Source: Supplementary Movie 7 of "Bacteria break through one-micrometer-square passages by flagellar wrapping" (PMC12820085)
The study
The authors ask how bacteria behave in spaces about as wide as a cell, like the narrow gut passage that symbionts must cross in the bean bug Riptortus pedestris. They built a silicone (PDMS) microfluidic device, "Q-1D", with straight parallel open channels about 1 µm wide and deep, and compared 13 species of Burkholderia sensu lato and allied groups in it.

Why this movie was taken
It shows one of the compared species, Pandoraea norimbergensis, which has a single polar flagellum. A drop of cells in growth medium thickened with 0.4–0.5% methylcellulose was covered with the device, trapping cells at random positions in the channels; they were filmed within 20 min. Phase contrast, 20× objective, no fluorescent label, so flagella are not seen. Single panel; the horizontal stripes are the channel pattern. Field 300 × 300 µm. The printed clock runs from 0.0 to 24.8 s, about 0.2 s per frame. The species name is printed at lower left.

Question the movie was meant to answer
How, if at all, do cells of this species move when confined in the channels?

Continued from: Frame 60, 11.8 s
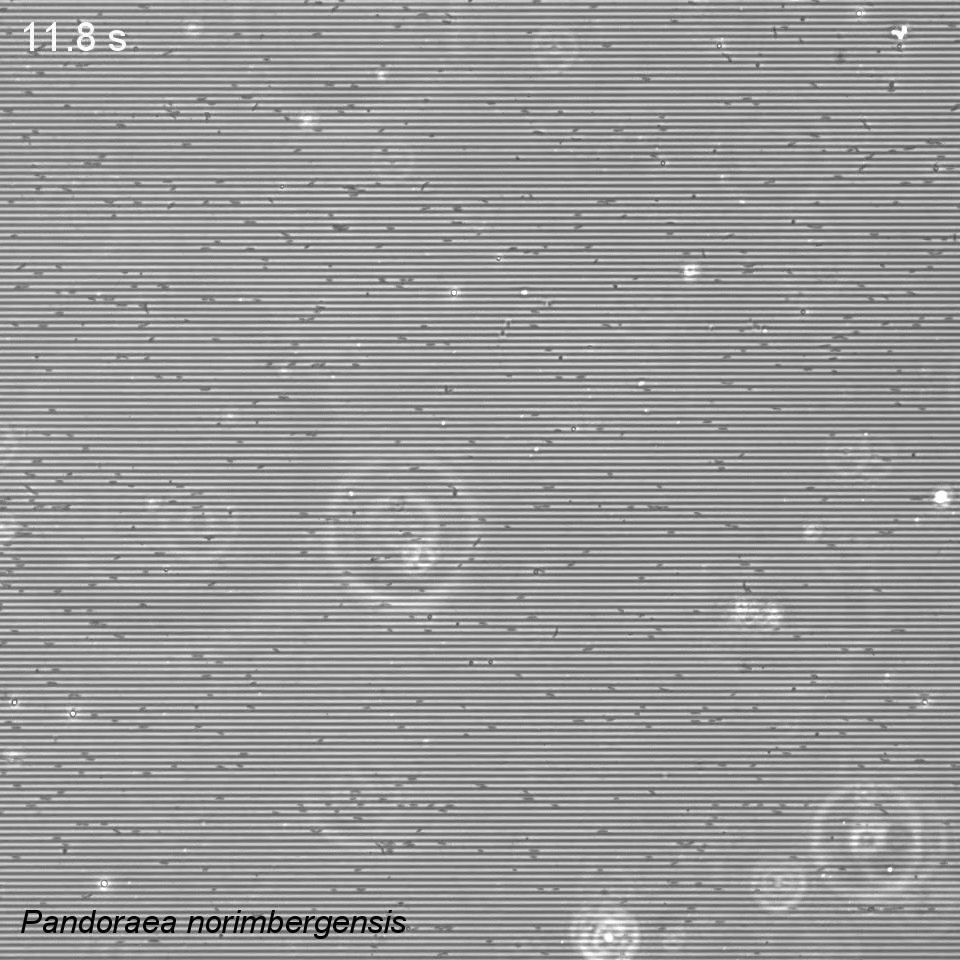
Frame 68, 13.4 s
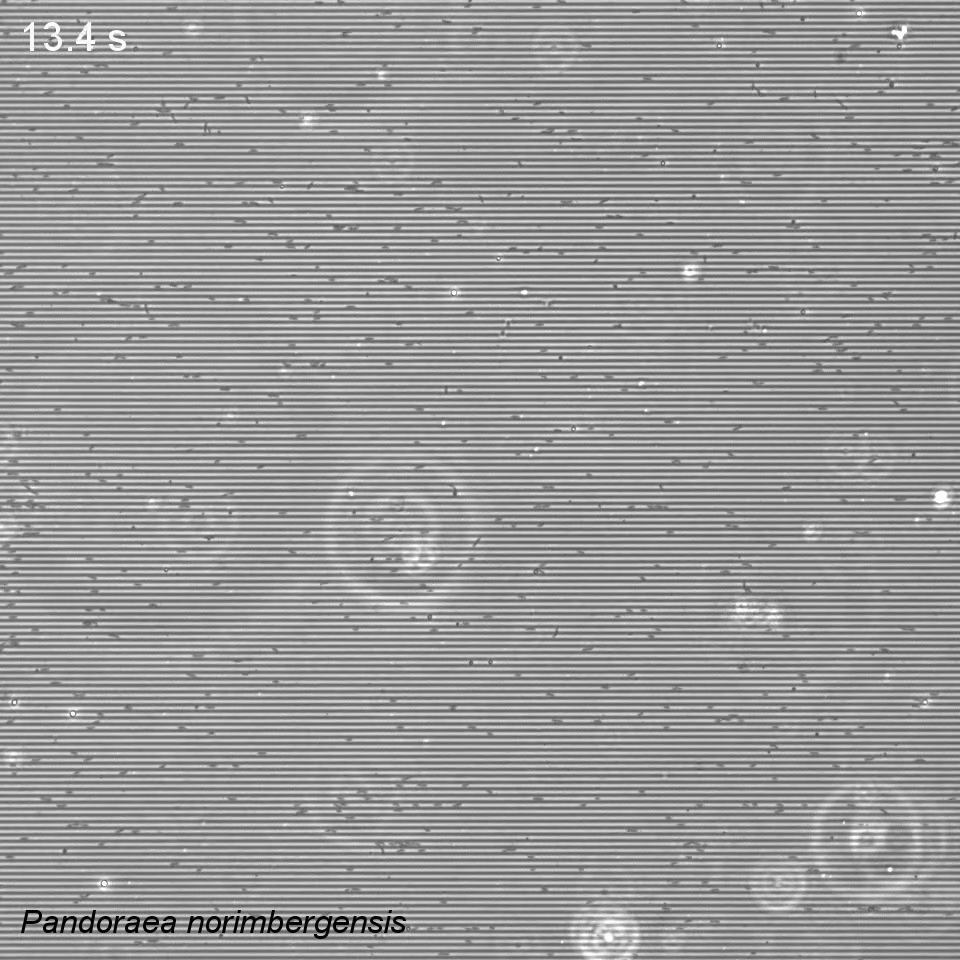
*P. norimbergensis* swimmers repeatedly approach and leave a cell that is held across the channels. In the left half, an upright rod keeps its place, and a neighbour in one of the channels it touches turns at 12.4 s, about 12 µm away, and runs back towards it. By 13.2–13.4 s aligned cells form a nearly continuous, slightly slanting chain beside the rod. The slant shows that the chain occupies more than one channel, so it combines one returning swimmer with others meeting there; the upright rod may delay them.

At the upper-left knot, one member slides a few micrometres out along the channel from about 12.6 s and stays close. The knot is therefore a loose stack of cells, not one fixed clump. The file left of centre keeps its two slow cells, and the slanted pair still ends the lower file while swimmers beside it change position. Elsewhere, cells continue to run and reverse.

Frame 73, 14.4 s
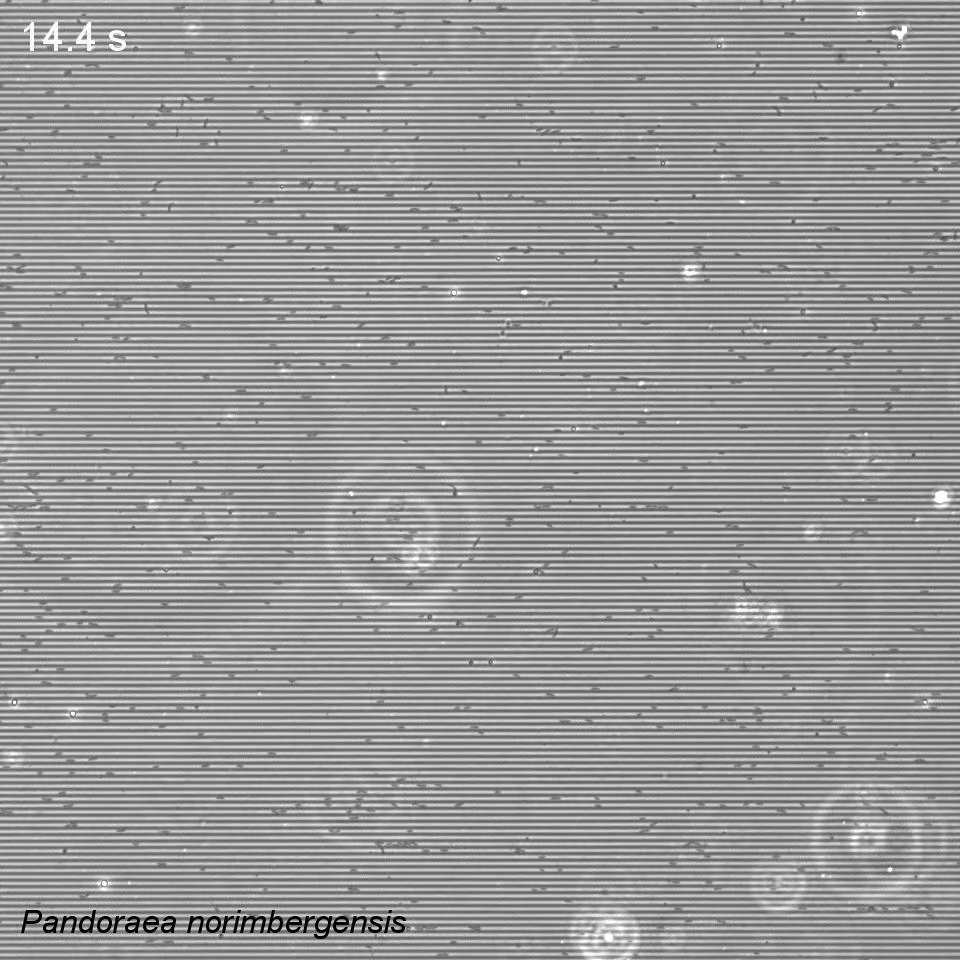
*P. norimbergensis* shows how a swimmer becomes a crosswise cell. In the upper left, a rod lying along its channel tilts at 13.6–13.8 s and by 14.0 s stands across the stripes, where it stays to 14.4 s. Crosswise posture is thus not only a legacy of loading: a cell can lift or tip out of its channel during swimming, probably where the device sits loosely, and be held there.

The chain beside the upright rod in the left half shortens into a small crowd in two neighbouring channels, with a clear gap between it and the rod. Swimmers that reached the rod have therefore backed away, as reversal would allow, and it is at most a brief obstacle.

The upper-left knot and the slanted pair at the lower file keep their places, while aligned cells around them go on running and turning. Local contact or motor state, rather than confinement alone, probably decides which cells stall.

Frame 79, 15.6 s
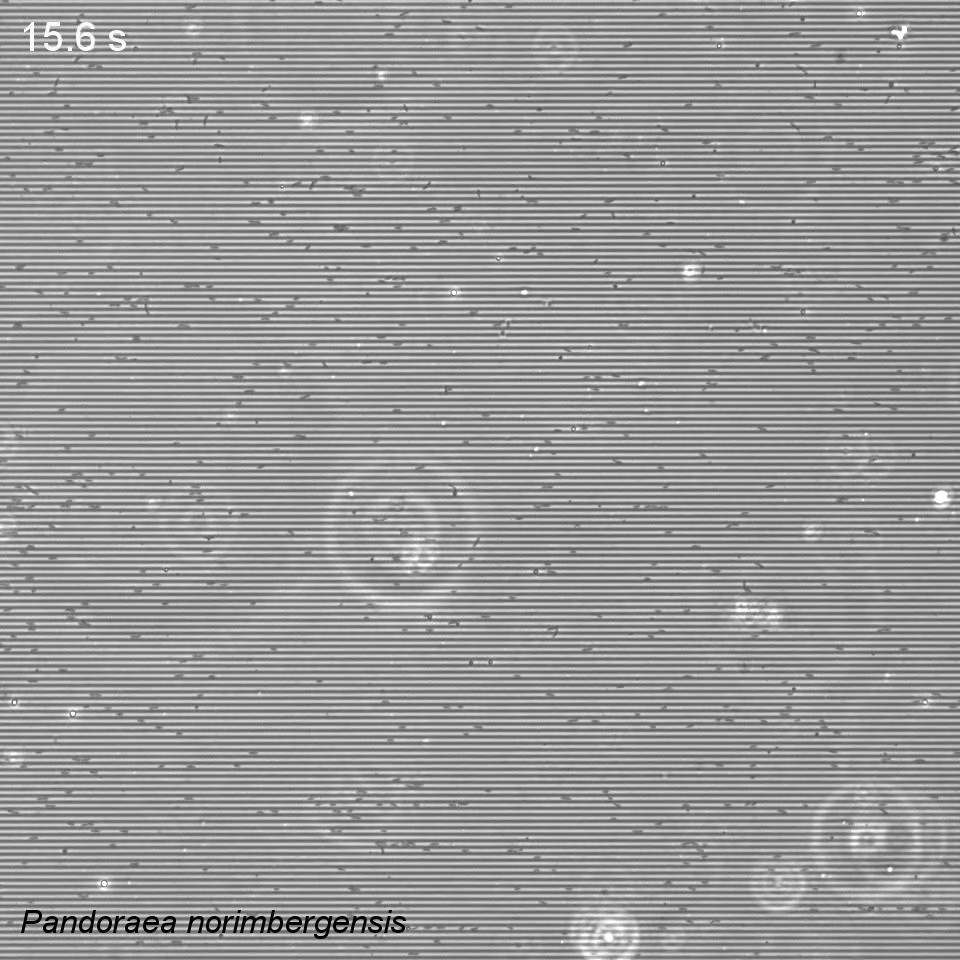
*P. norimbergensis* cells can leave the crosswise state by dropping into another channel. In the upper left, the rod that recently tipped upright stays so until about 15.2 s, slants at 15.4 s and by 15.6 s is settling along a channel roughly two stripe widths from its position at 14.4 s. The hold thus lasted just over a second, and the cell ends up in a different channel. Such an excursion lets a swimmer change lanes, so channels need not trap it for good.

The upright rod farther down the left half stays at its site. A swimmer beside it turns at about 15.0 s and comes back, so the crowd that forms again by 15.6 s includes a cell returning by reversal rather than only a chance alignment.

The upper-left knot and the slanted pair at the lower file hold position, while two swimmers from that file have moved well away along its channel. Running and reversing continue elsewhere with no net drift.

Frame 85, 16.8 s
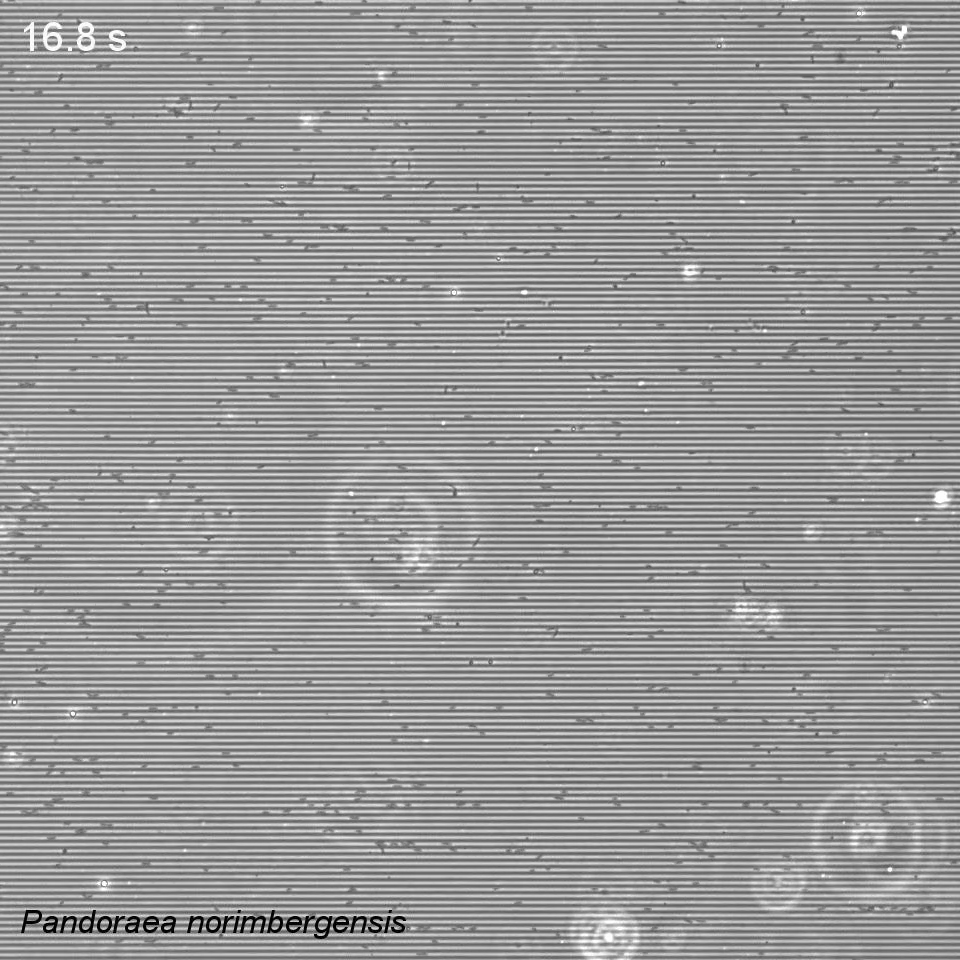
*P. norimbergensis* cells can pass one another inside a single channel. In the lower right, a fast swimmer meets a slower one head-on; they lie side by side at 16.2 s, overlap at 16.4 s and then separate, the fast one carrying on along its line. The passage therefore leaves room for two rods, perhaps with one riding above the other in the open channel. Files of cells need not mean that swimmers are unable to overtake.

At the upper-left knot, the swimmer that stopped against it at about 9 s, or a knot cell in its place, moves off the way it came. Contact held it for several seconds but did not bind it, and reversing out explains the departure without a turn. The knot's core remains.

Beside the upright rod in the left half, a swimmer again comes into contact by 16.4–16.8 s. Meanwhile, aligned cells elsewhere keep running and reversing in both directions.

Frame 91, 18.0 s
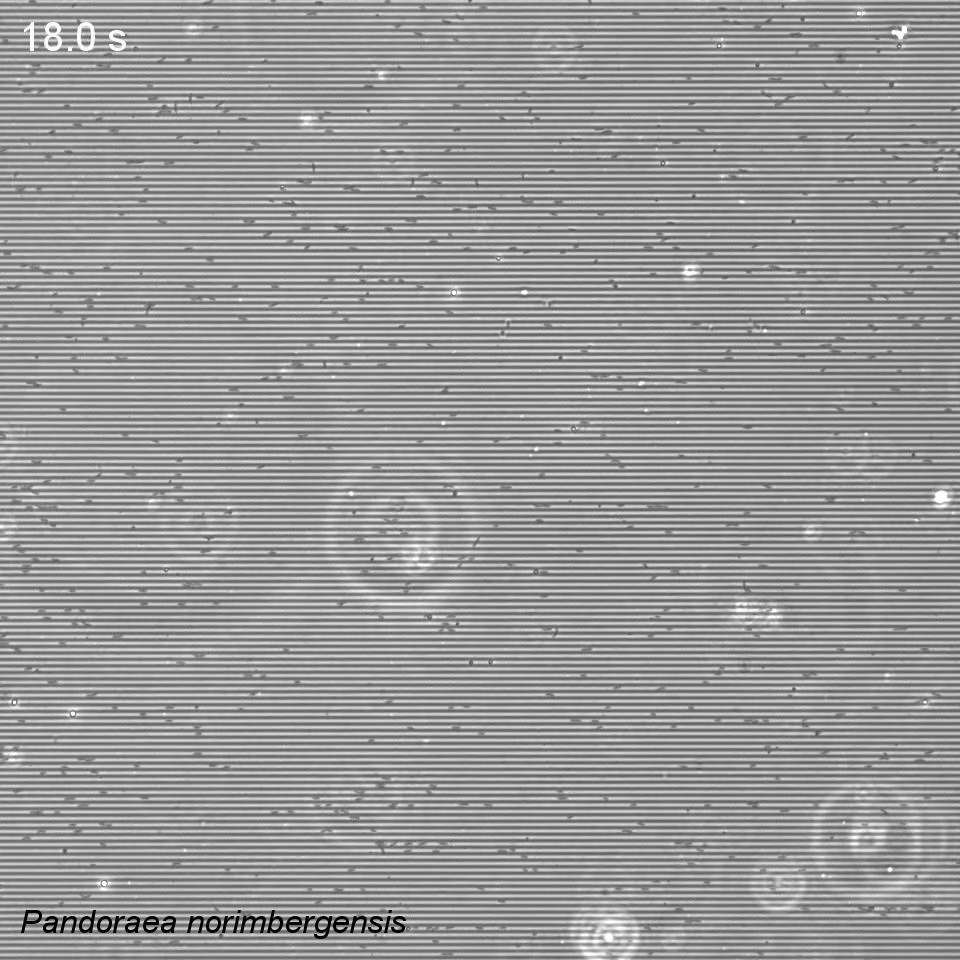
*P. norimbergensis* cells that look arrested can start swimming again. Near mid-field, the long aligned rod that slid out and back early on, and then held its site for about 13 s, sets off at about 17 s and covers about 13 µm along its channel by 18.0 s, at roughly 11 µm/s. Its motor was evidently functional, so its long stop was a pause or a weak attachment, not a permanent loss of propulsion.

In the left half, the upright rod keeps its site while its aligned neighbour shifts from one side to the other. By 17.8–18.0 s the pair makes a slanted, forked outline, so part of the apparent posture change is overlap.

Near the top left, a dense tangle loosens, leaving several aligned rods and two upright ones. The upper-left knot keeps its core, and swimmers elsewhere continue to reverse. The held fraction is thus partly a changing population.

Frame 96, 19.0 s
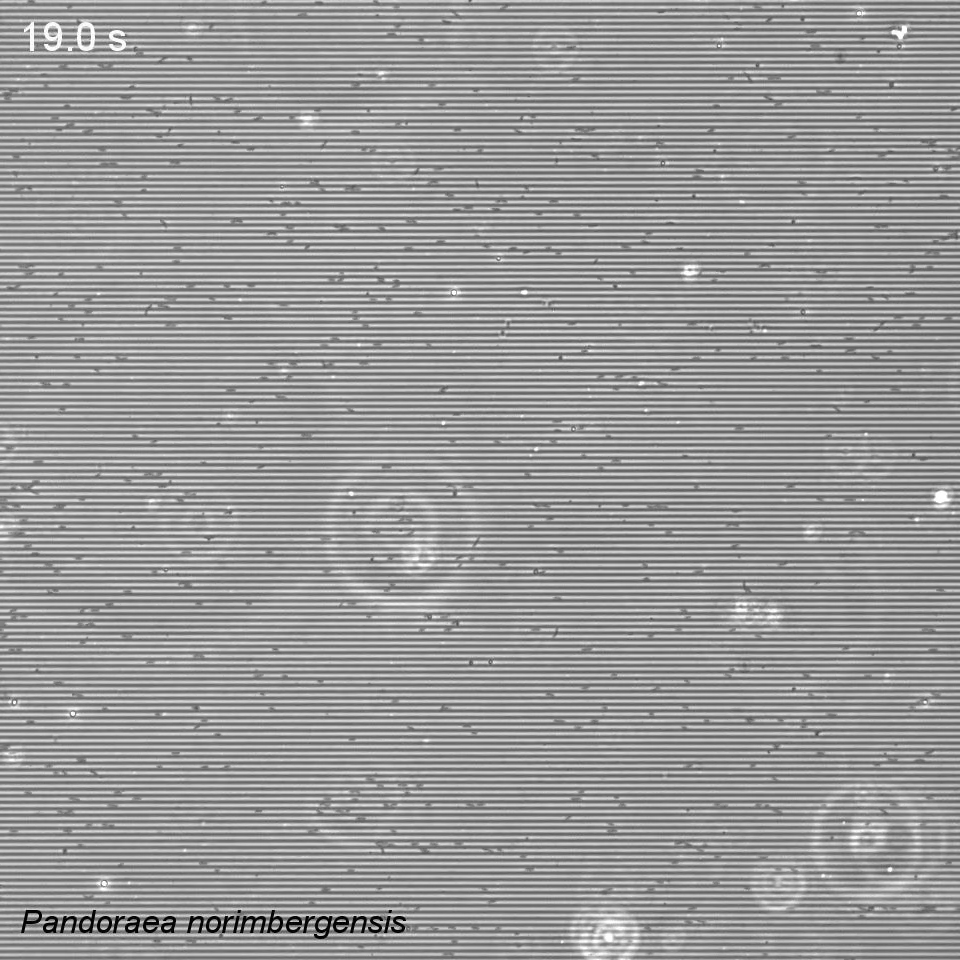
*P. norimbergensis* cells move across the ridges as well as along the channels. Near the top left, a rod left standing by the loosening tangle travels about 4 µm across the stripes between 18.0 and 19.0 s, crosswise throughout until it begins to slant at the end. Farther down, an aligned rod tilts from 18.6 s and is steeply slanted by 19.0 s, repeating the way another cell tipped out of its channel a few seconds ago. Both favour local gaps above the ridges.

The held upright rod in the left half now leans clearly. Its neighbour slides off one end by about 19 s, and the rod keeps its slant without it, so it has pivoted on its contact point as well as being overlapped. Its own motor or the departing neighbour's push could have turned it.

The mid-field cell that resumed swimming continues along its channel. Aligned cells elsewhere keep running and reversing.

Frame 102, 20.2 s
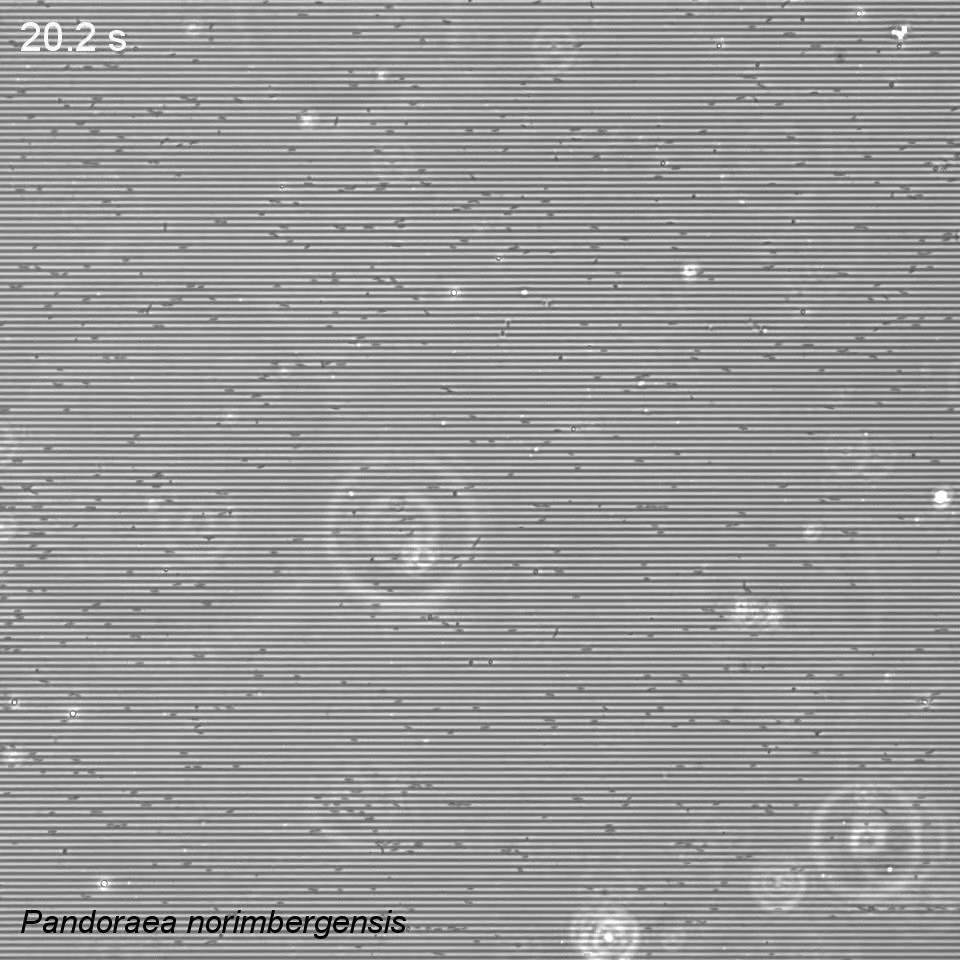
*P. norimbergensis* cells enter and leave the crosswise state within seconds. In the left half, the rod that began to tilt at 18.6 s is upright by 19.2 s and stays so to 20.2 s, bridging about two channels. It arrived as an aligned swimmer, so its arrest is new. Near the top left, the reverse occurs: a rod that had stood upright for about two seconds leans from 19.4 s and lies along a channel by 20.2 s.

Near mid-field, the long cell that resumed swimming meets a short bent cell in the same channel. They overlap at 19.4 s and separate by 19.8 s, the long one continuing as before, so it has passed. The short cell, almost stationary until then, now moves off the other way. The contact may have dislodged it, although it could have started by itself.

One cell also leaves the upper-left knot on its far side. Reversals continue among aligned swimmers throughout the field.

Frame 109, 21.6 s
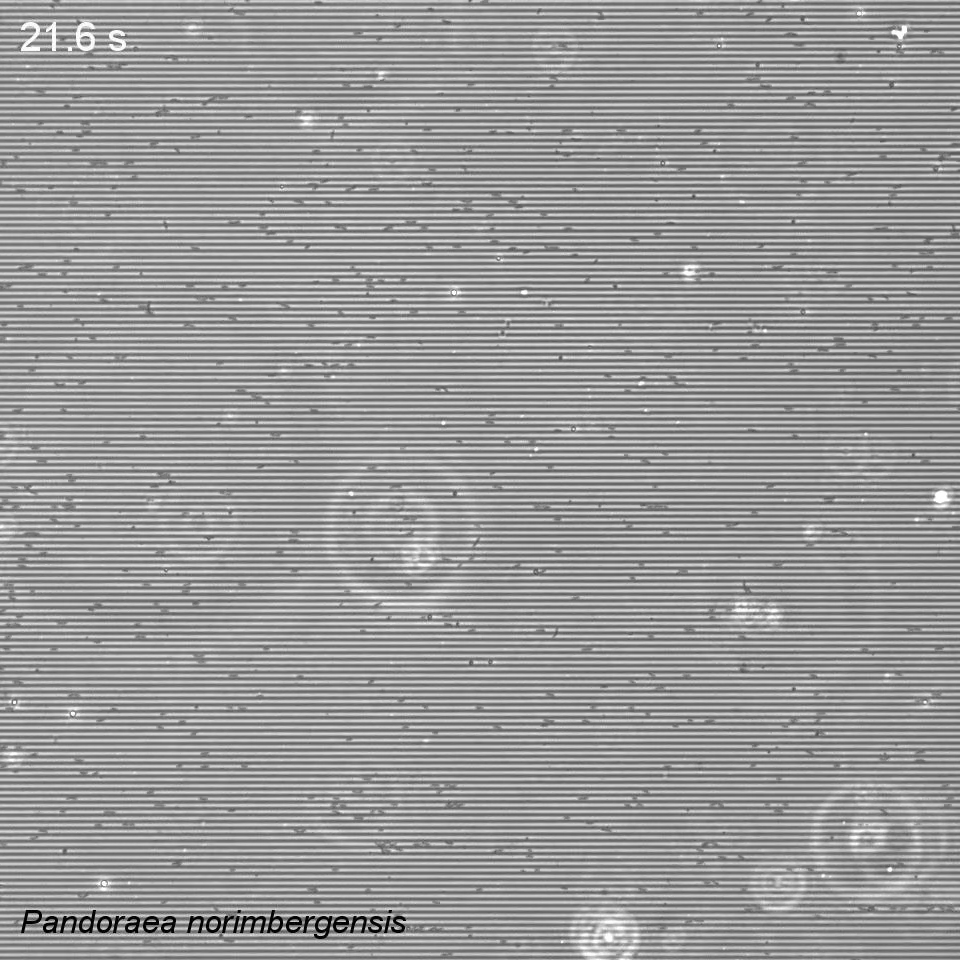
*P. norimbergensis* keeps swimming and reversing along the channels, while a recently tipped cell shows what being held across them looks like. The upright rod in the left half stays crosswise and sways by only about 1 µm across the stripes between 20.4 and 21.6 s, leaning and straightening. That small, back-and-forth motion suggests a rod pressed or attached at one point, with its motor probably still turning; diffusion against a contact could also contribute. It contrasts with the crosswise rods that earlier crossed several channels, so posture alone does not tell whether a cell can move.

The older held rod lower in the left half becomes steeper by 20.8 s as an aligned cell comes to overlap it, making a cross-like outline.

At the lower file, swimmers that had gone out along the channel are back beside the slanted pair. Files there re-form because cells reverse and return, not because the same cells have stayed.

